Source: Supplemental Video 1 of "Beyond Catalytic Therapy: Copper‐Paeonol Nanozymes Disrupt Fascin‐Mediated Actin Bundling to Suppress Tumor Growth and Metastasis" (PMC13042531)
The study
The authors make small particles from copper ions and the plant phenol paeonol (CuPaeNs), which have peroxidase-like activity, and test what they do to the growth, shape, actin cytoskeleton and movement of cultured tumour cells, and to tumours in mice.

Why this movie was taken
It belongs to a live-tracking set of B16 mouse melanoma cells in 96-well plates, given PBS, paeonol, CuCl2 or CuPaeNs. Cells were seeded at 4,000 per well, grown for 24 h, treated, then observed for 24 h at 37 °C on a PerkinElmer Operetta CLS high-content imager. There is one panel. The file does not name its treatment; from the order of the groups it is probably the PBS control, but this is not certain. Cells appear grey on black; the imaging mode and any dye are not stated. The coloured outlines and lines are presumably the overlay of the automatic tracking (Harmony 4.1 software), not fluorescent markers. No clock or scale bar is visible; about 144 frames over 24 h would be roughly 10 min apart.

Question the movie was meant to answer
How do B16 cells in this group move, divide and cover the surface over the observation period?

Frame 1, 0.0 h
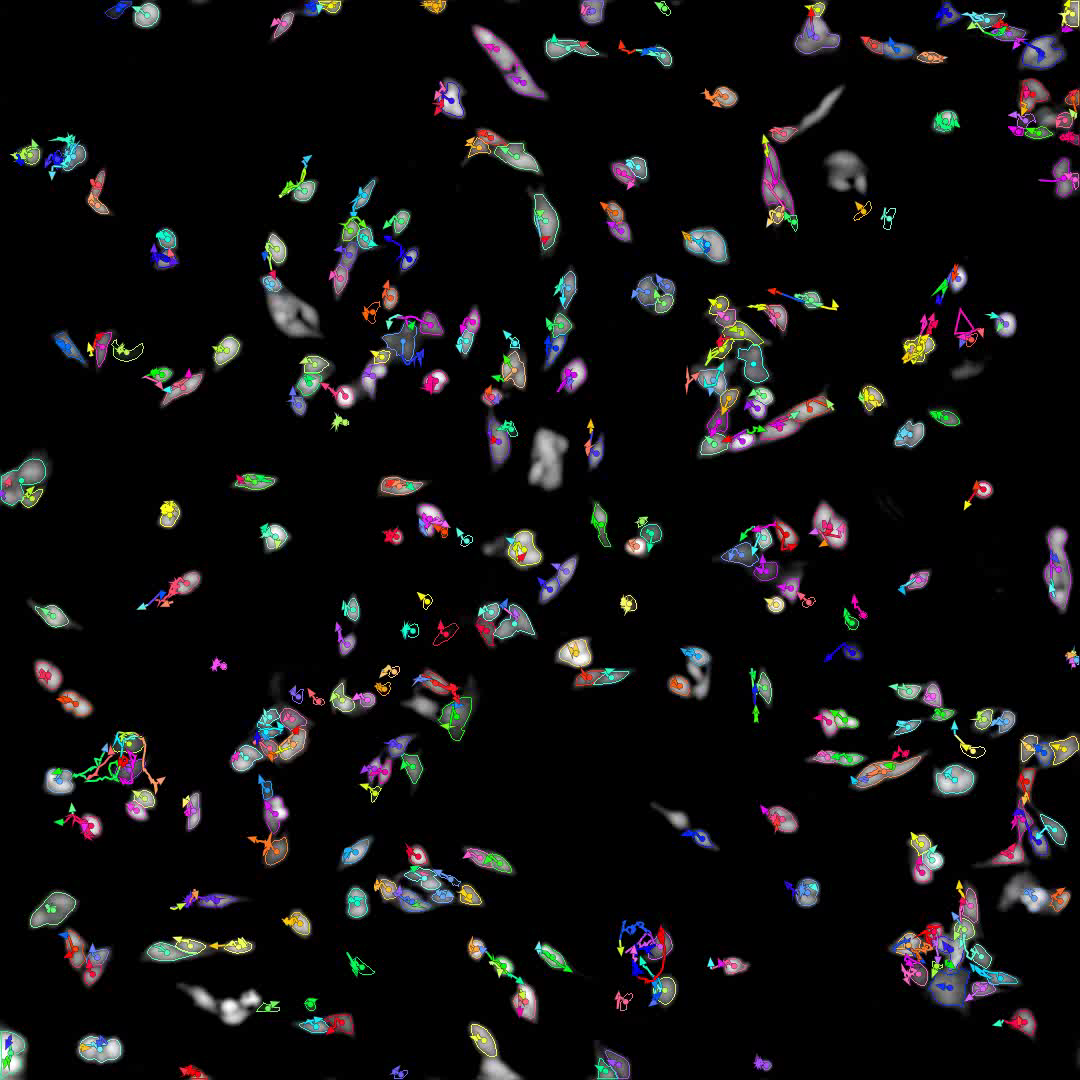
These are B16 mouse melanoma cells, adherent tumour cells that crawl individually or in loose groups. In such cells generally, actin polymerisation pushes the leading edge forward, integrin adhesions grip the surface, and myosin II contraction pulls in the rear. Cells also round up to divide, and B16 populations commonly double in well under a day, so motility and proliferation together fill the dish. The experiment asks whether copper-paeonol particles disturb this, possibly through peroxide-driven oxidative damage to actin. If this is the PBS group, as is likely, it sets the baseline.

About a day after seeding, the population is still sparse, with wide bare surface between cells. Many cells are spindle-shaped or oval, showing that they have attached and polarised, while scattered small clusters probably reflect recent divisions or chance contacts. Compact, bright, rounded cells could be entering mitosis, weakly attached or dying; one frame cannot distinguish these. Their brightness may reflect thickness if this is a computed phase image. A few much larger bodies may be overspread cells or unresolved groups.

The tracking lines already present cannot be read as movement seen so far, and some outlines split or merge cells, so outline number is not a reliable cell count.

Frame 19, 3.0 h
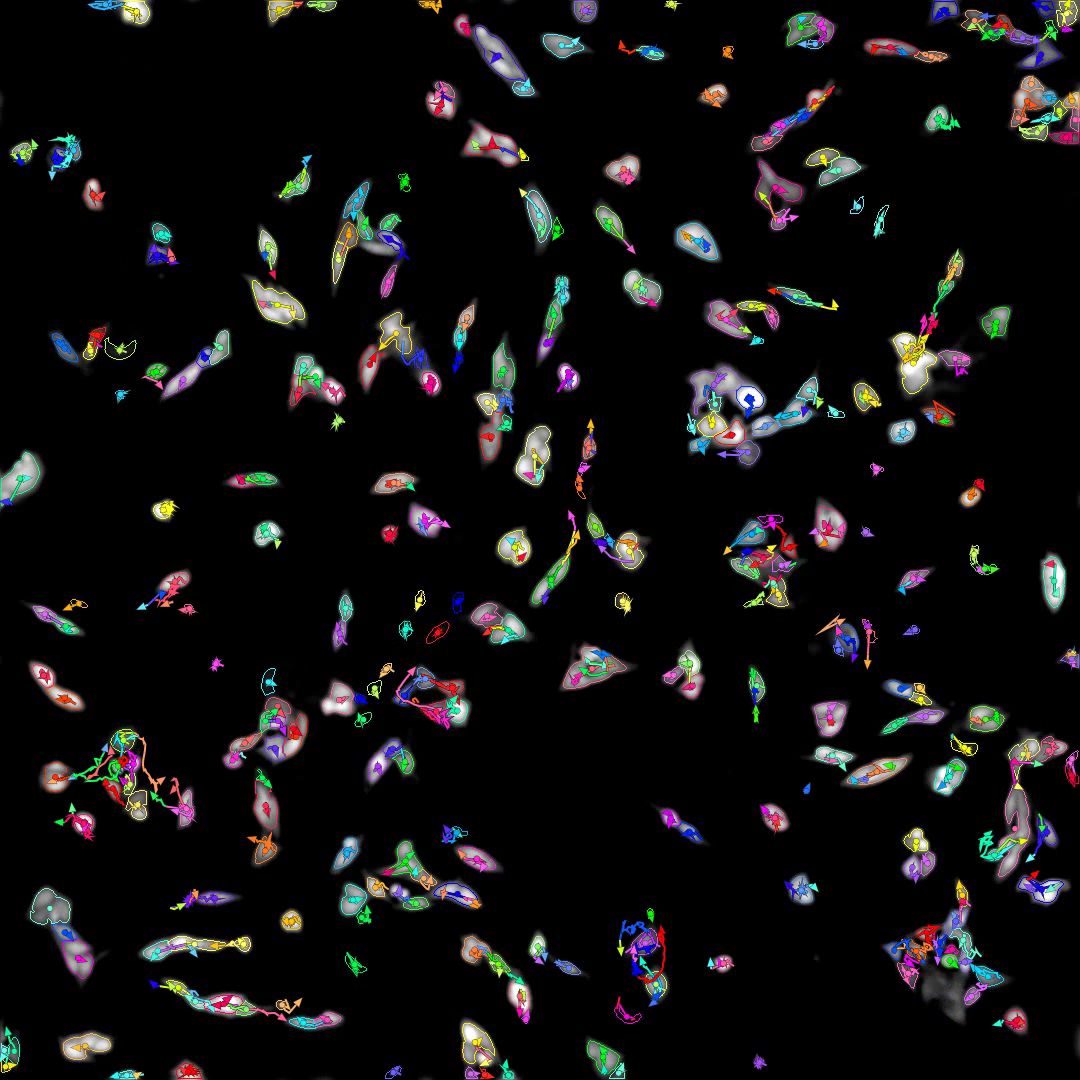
Over these three hours the B16 cells mostly remodel their shape and contacts, a few divide, and few travel far: many can be found within about a body length of where they began. Lower left of centre, a rounded cell pinches at 0.5 h into two joined halves, which then flatten beside the neighbouring group, and a cell in that group rounds up and yields two small spheres at about 1.3 h. Rounding, cleavage and respreading within a few tens of minutes fits mitosis, when adherent cells loosen their grip on the surface (PMC10104879).

A compact cell and its spindle-shaped neighbour join into a broad, triangular patch within about 1.5 h, as expected if new adhesions let actin-driven protrusions spread and stay anchored. Meanwhile a loose, open cluster draws into a tighter, brighter group, probably through myosin contraction and cell-cell pulling. Within it a bright body, two-lobed at the start, stays compact for hours without respreading; weak attachment, arrest or early damage is possible.

In the upper right, a bright clump crosses bare surface at several cell widths per frame from 0.7 h and comes to rest near a small group by about 1.8 h. That is too fast for crawling, so it is probably a loose aggregate drifting above the attached cells. Several track lines are identical at both times, so they probably show whole paths rather than progress so far.

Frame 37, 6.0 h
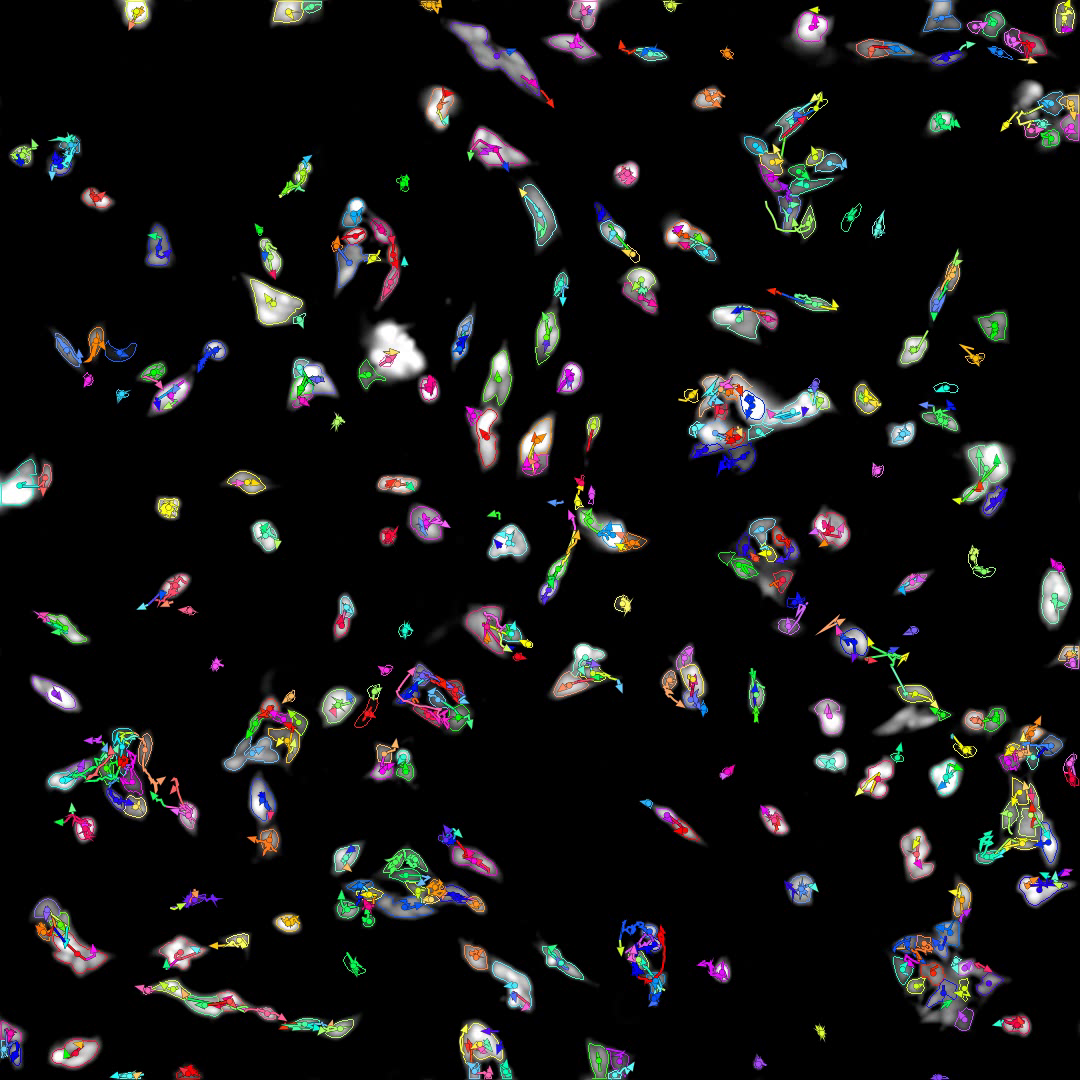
The B16 cells divide while still changing shape and contacts more than they travel. In an isolated pair below the centre, the lower cell contracts, brightens and is two cells by 4.2 h, which then elongate and separate; the upper cell rounds at 5.8 h and splits at 6.0 h. Two cells have become four almost on the spot, so growth here needs no migration.

The arch of spread cells left of centre changes in two ways. A cell in one limb rounds at 3.5 h and is two bright spheres by 3.8 h, again a division. At 3.7 h bright material also appears over the crown of the arch within a single 10-minute step, and the whole becomes one lobed mass by 6 h. A loose aggregate settling there would explain the suddenness; abrupt rounding of the spread cells is the alternative. Nearby, one group flattens into a broad triangle, probably as actin-driven protrusions anchor, while a central-right cluster loosens into separate cells.

The bright body in the tight cluster stays compact while other cells complete division within a few tens of minutes, so ordinary mitosis is unlikely; arrest, weak attachment or damage remain possible. The bright clump in the upper right breaks away and crosses several cell lengths within half an hour, leaving a small cell behind and coming to rest near the right edge, so drift after detachment fits better than crawling. The surface remains mostly bare.

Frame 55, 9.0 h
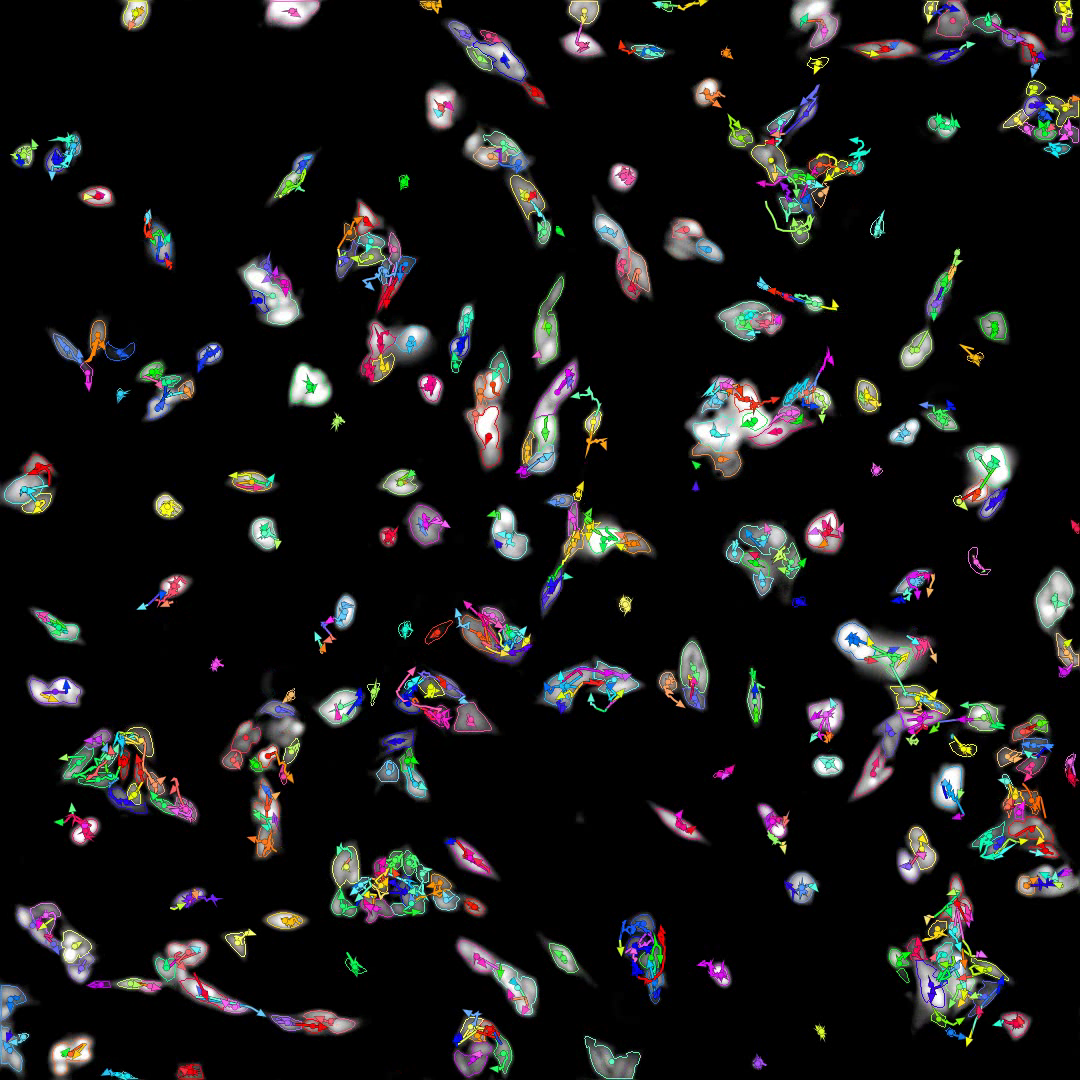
The B16 cells go on dividing, joining, contracting and respreading. In the spindle that forms the lower tail of the central star-shaped group, rounded units appear at 6.0 h and one has pinched into two small spheres by 6.3 h, after which the chain elongates again. Daughters that stay in line would lengthen a strand without any cell crawling along it.

The lobed mass separates by about 7.5 h and leaves at least two touching bodies. If it was a settled aggregate, part of it has now moved off or flattened; temporary contraction followed by re-adhesion is the alternative, and either fits better than death of the whole mass. The broad triangular group gives up its spread form by 7 h and becomes a compact, bright body, alone on bare surface, so its adhesions were not lasting anchors. Its upper neighbour stays separate and instead joins the cell above it by about 7.7 h.

In the centre, an oval cell elongates and meets a rounder neighbour by 8 h, and they remain end to end. The long arm of the tight cluster stays extended but, from about 7.2 h, resolves into a string of rounded bodies, by division along it or by contraction of cells already there.

Many isolated cells stay nearly in place. Cells cover about 18% of the surface, up from about 14% at the start, so the bare area remains extensive.

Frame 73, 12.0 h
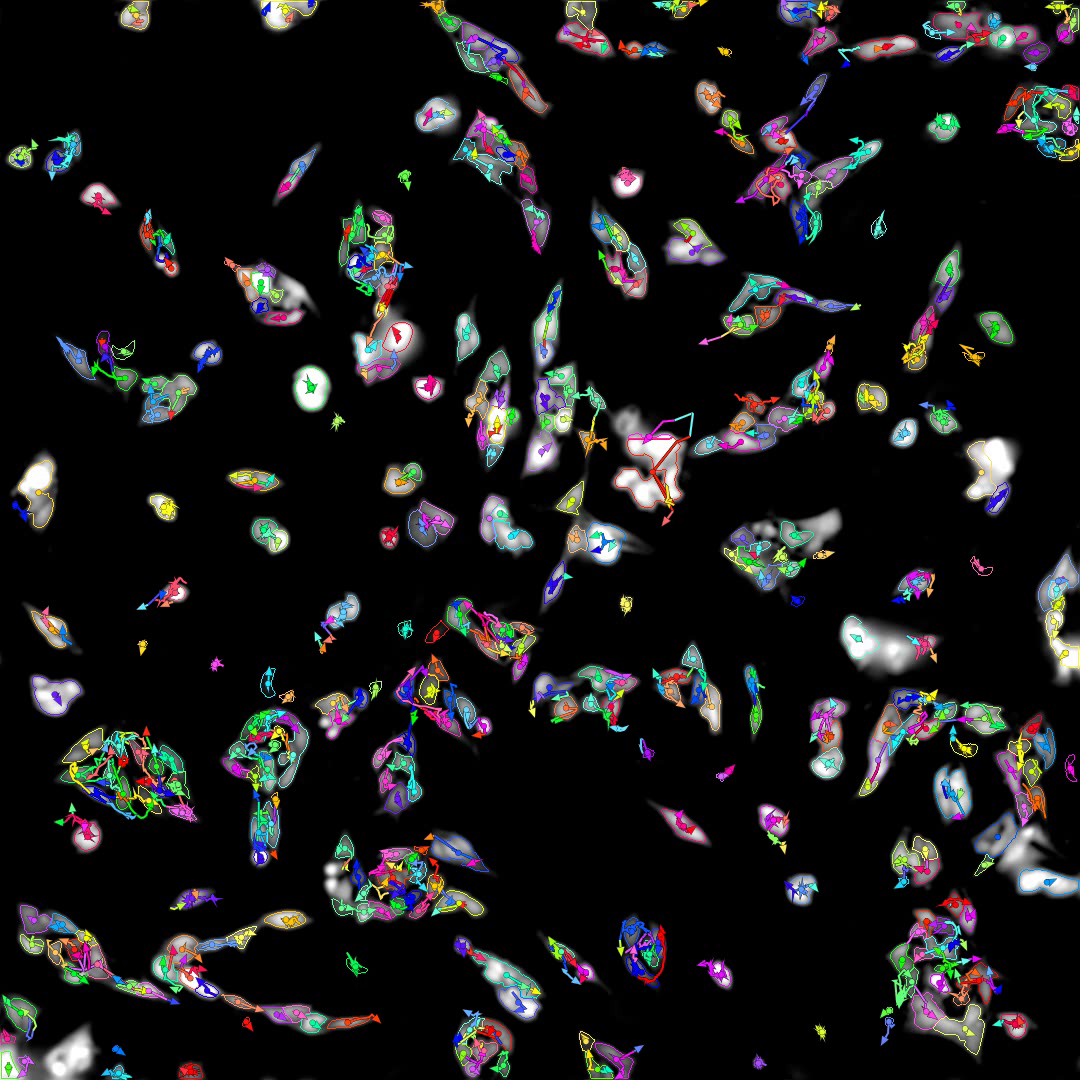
The B16 population now shows two kinds of behaviour: anchored cells that divide, extend and join, and bright material that seems barely anchored. In the right-centre cluster, a bright clump changes outline every half hour, shifts back and forth, then lies clear of its former neighbours by 12 h, while the spread cells beside it stay put. Rolling or drift of a loosely attached aggregate explains this better than coordinated crawling. Whether its cells are alive is unclear.

Among the anchored cells, one in the lower-left spindle rounds up at 10.5 h, becomes two bright spheres lying along the spindle's axis and flattens back into it within about 30 minutes. Left of the lower centre a spindle cell does the same at 11.3–11.5 h. Division along the strand adds length as well as cells, and the lower-left spindle links up with the nearby chain by 12 h. Just above the right-centre cluster, an oval cell meets a thin spindle neighbour by 11 h and they form a long, tapering pair, consistent with protrusion and new contact.

Two bright, compact bodies, one left of centre and one in the central star-shaped group, persist from about 9.5 to 12 h. Beside divisions that finish so quickly, this is far too long for ordinary mitosis of one cell; a tightly packed group, weak adhesion, arrest or damage is possible. Bare surface remains extensive.

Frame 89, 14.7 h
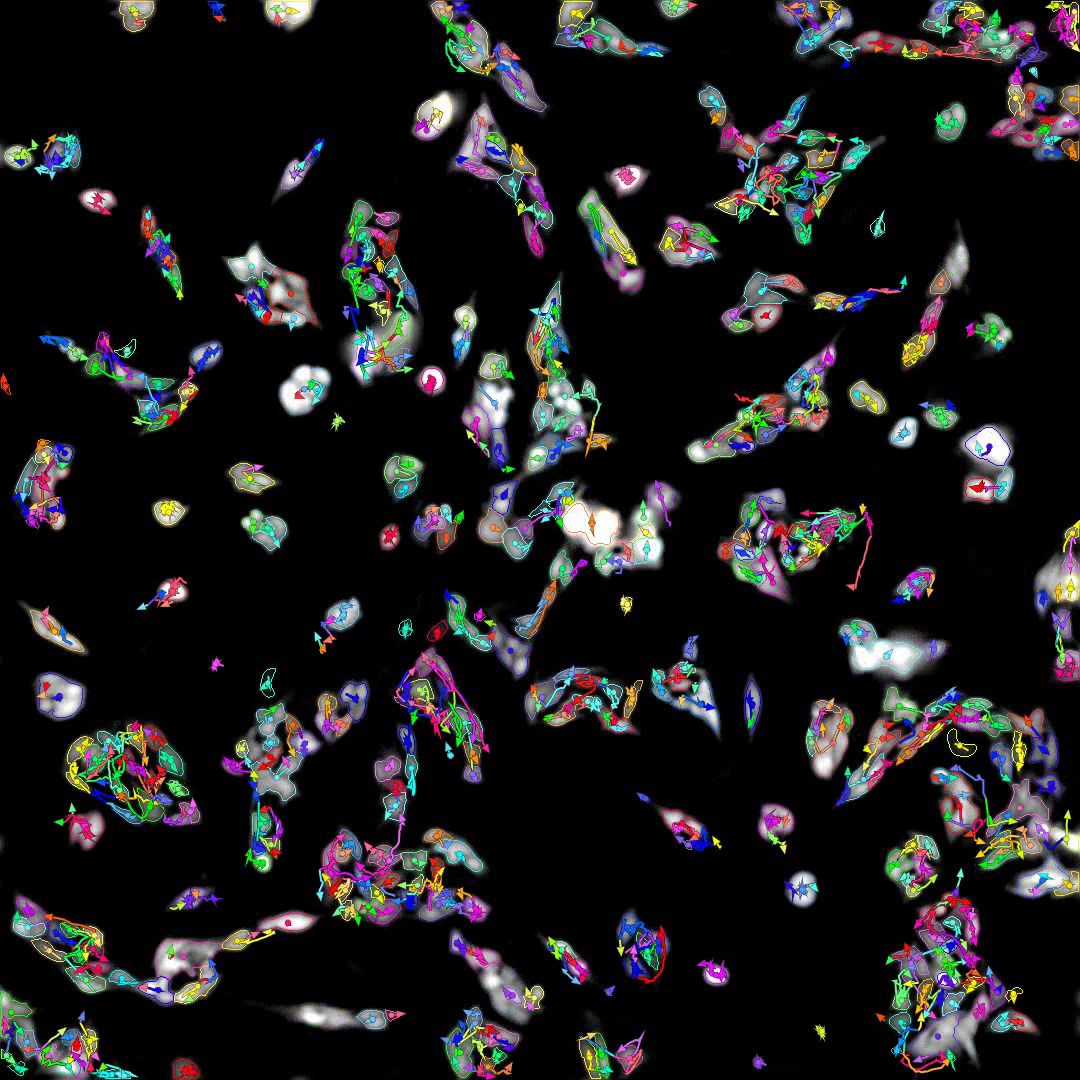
The B16 cells multiply in place. An isolated rounded body left of centre, with bare surface all round it, holds one bright cell that rounds fully by 13.2 h and cleaves into two spheres at 13.3 h; on its other side another cell rounds at 14.5 h and is two by 14.7 h. The daughters flatten against their neighbours instead of dispersing, so the body becomes a small colony. In a spindle-shaped pair just above it, cells round and split between 12.3 and 13 h. A cell within the tall left-centre cluster does the same at 12.3–12.5 h.

The drifting clump now seems to have lodged. Between 12 and 12.5 h it shifts down onto the central star-shaped group, and bright, lobed material then stays there, still changing outline. Renewed adhesion or trapping by neighbours could stop it; its viability remains unclear.

Elsewhere contacts both break and form. The lower-left spindle parts from the chain by about 12.8 h, so that link was brief. A bright body beneath the tall left-centre cluster dims around 14.2 h, consistent with flattening or with loose material leaving it.

The compact body left of centre becomes multilobed after about five hours. Division within a tightly packed group, as in the isolated body below it, fits at least as well as blebbing. In the lower right, an oval group shows a bright round cell at 14.2 h and becomes lobed, a possible division. Bare surface remains extensive.

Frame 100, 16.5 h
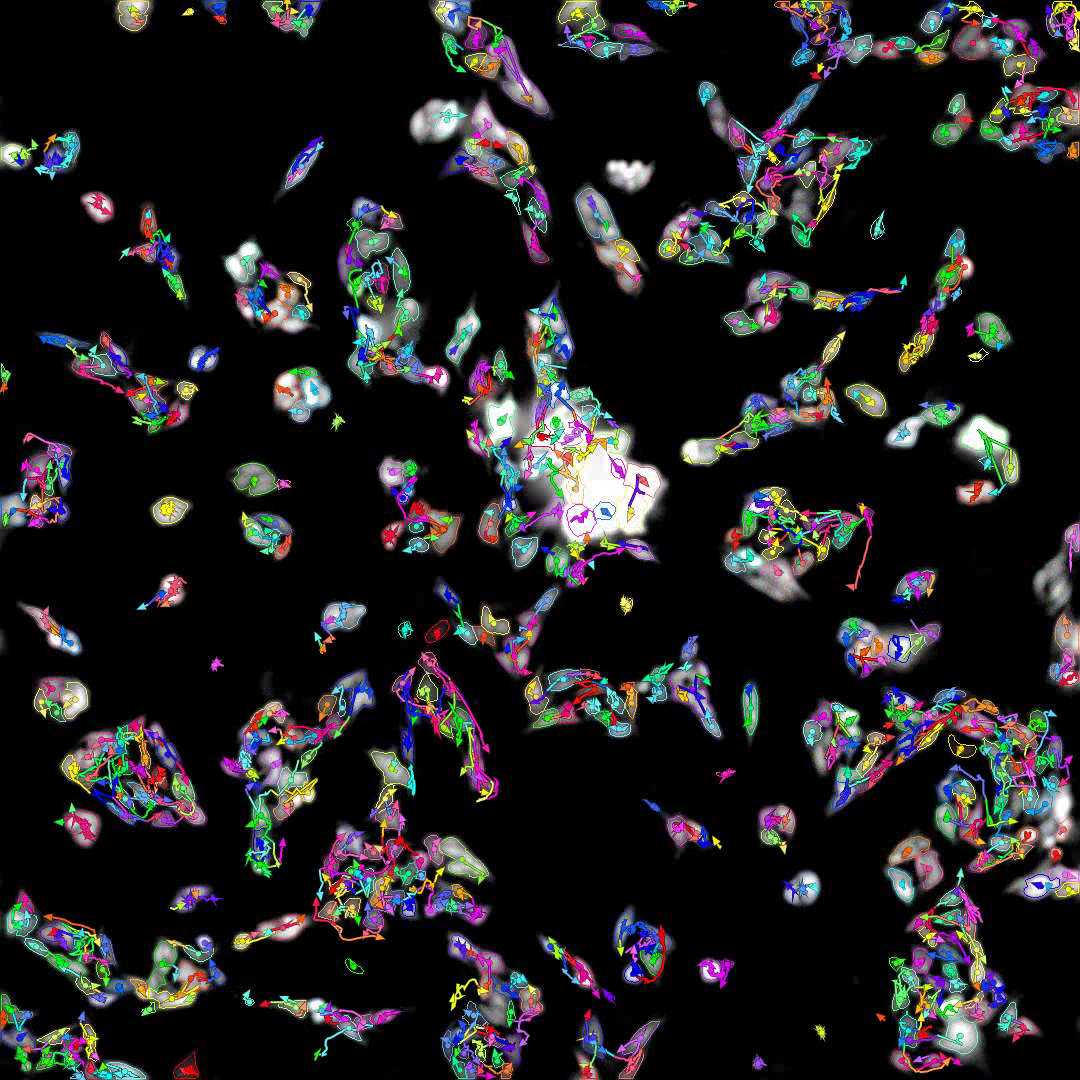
The most abrupt change is in the central star-shaped group, where the lodged clump is replaced by a far larger, bright mass: its saturated area more than doubles between 15.3 and 15.7 h, peaks near 16 h, and the mass then stays largely in place. Division or crawling could not build so much cell material in about 20 minutes. A floating aggregate probably settled onto the attached cells, with sudden piling-up of neighbours as an alternative. Saturation hides its cell borders, so the mass is no measure of growth.

The slower process, growth of the attached cells, continues around it. In the rounded group below the smeared body right of centre, one cell is a bright sphere at 16.2–16.3 h and two at 16.5 h. The bright, smeared body itself dims by 15.3 h, consistent with flattening or with loose material leaving. In the upper right, the small cluster links with the branched group.

The compact body left of centre sheds its smooth outline: small bright spheres appear at its margin around 14.7–15.3 h, and it then shows at least four units and a larger footprint than at 12 h. Added cell area makes division within a packed group more likely than blebbing of one cell. A rounded body near the left edge likewise broadens and shows several units. Cells now cover roughly 28% of the surface, so bare ground remains extensive.

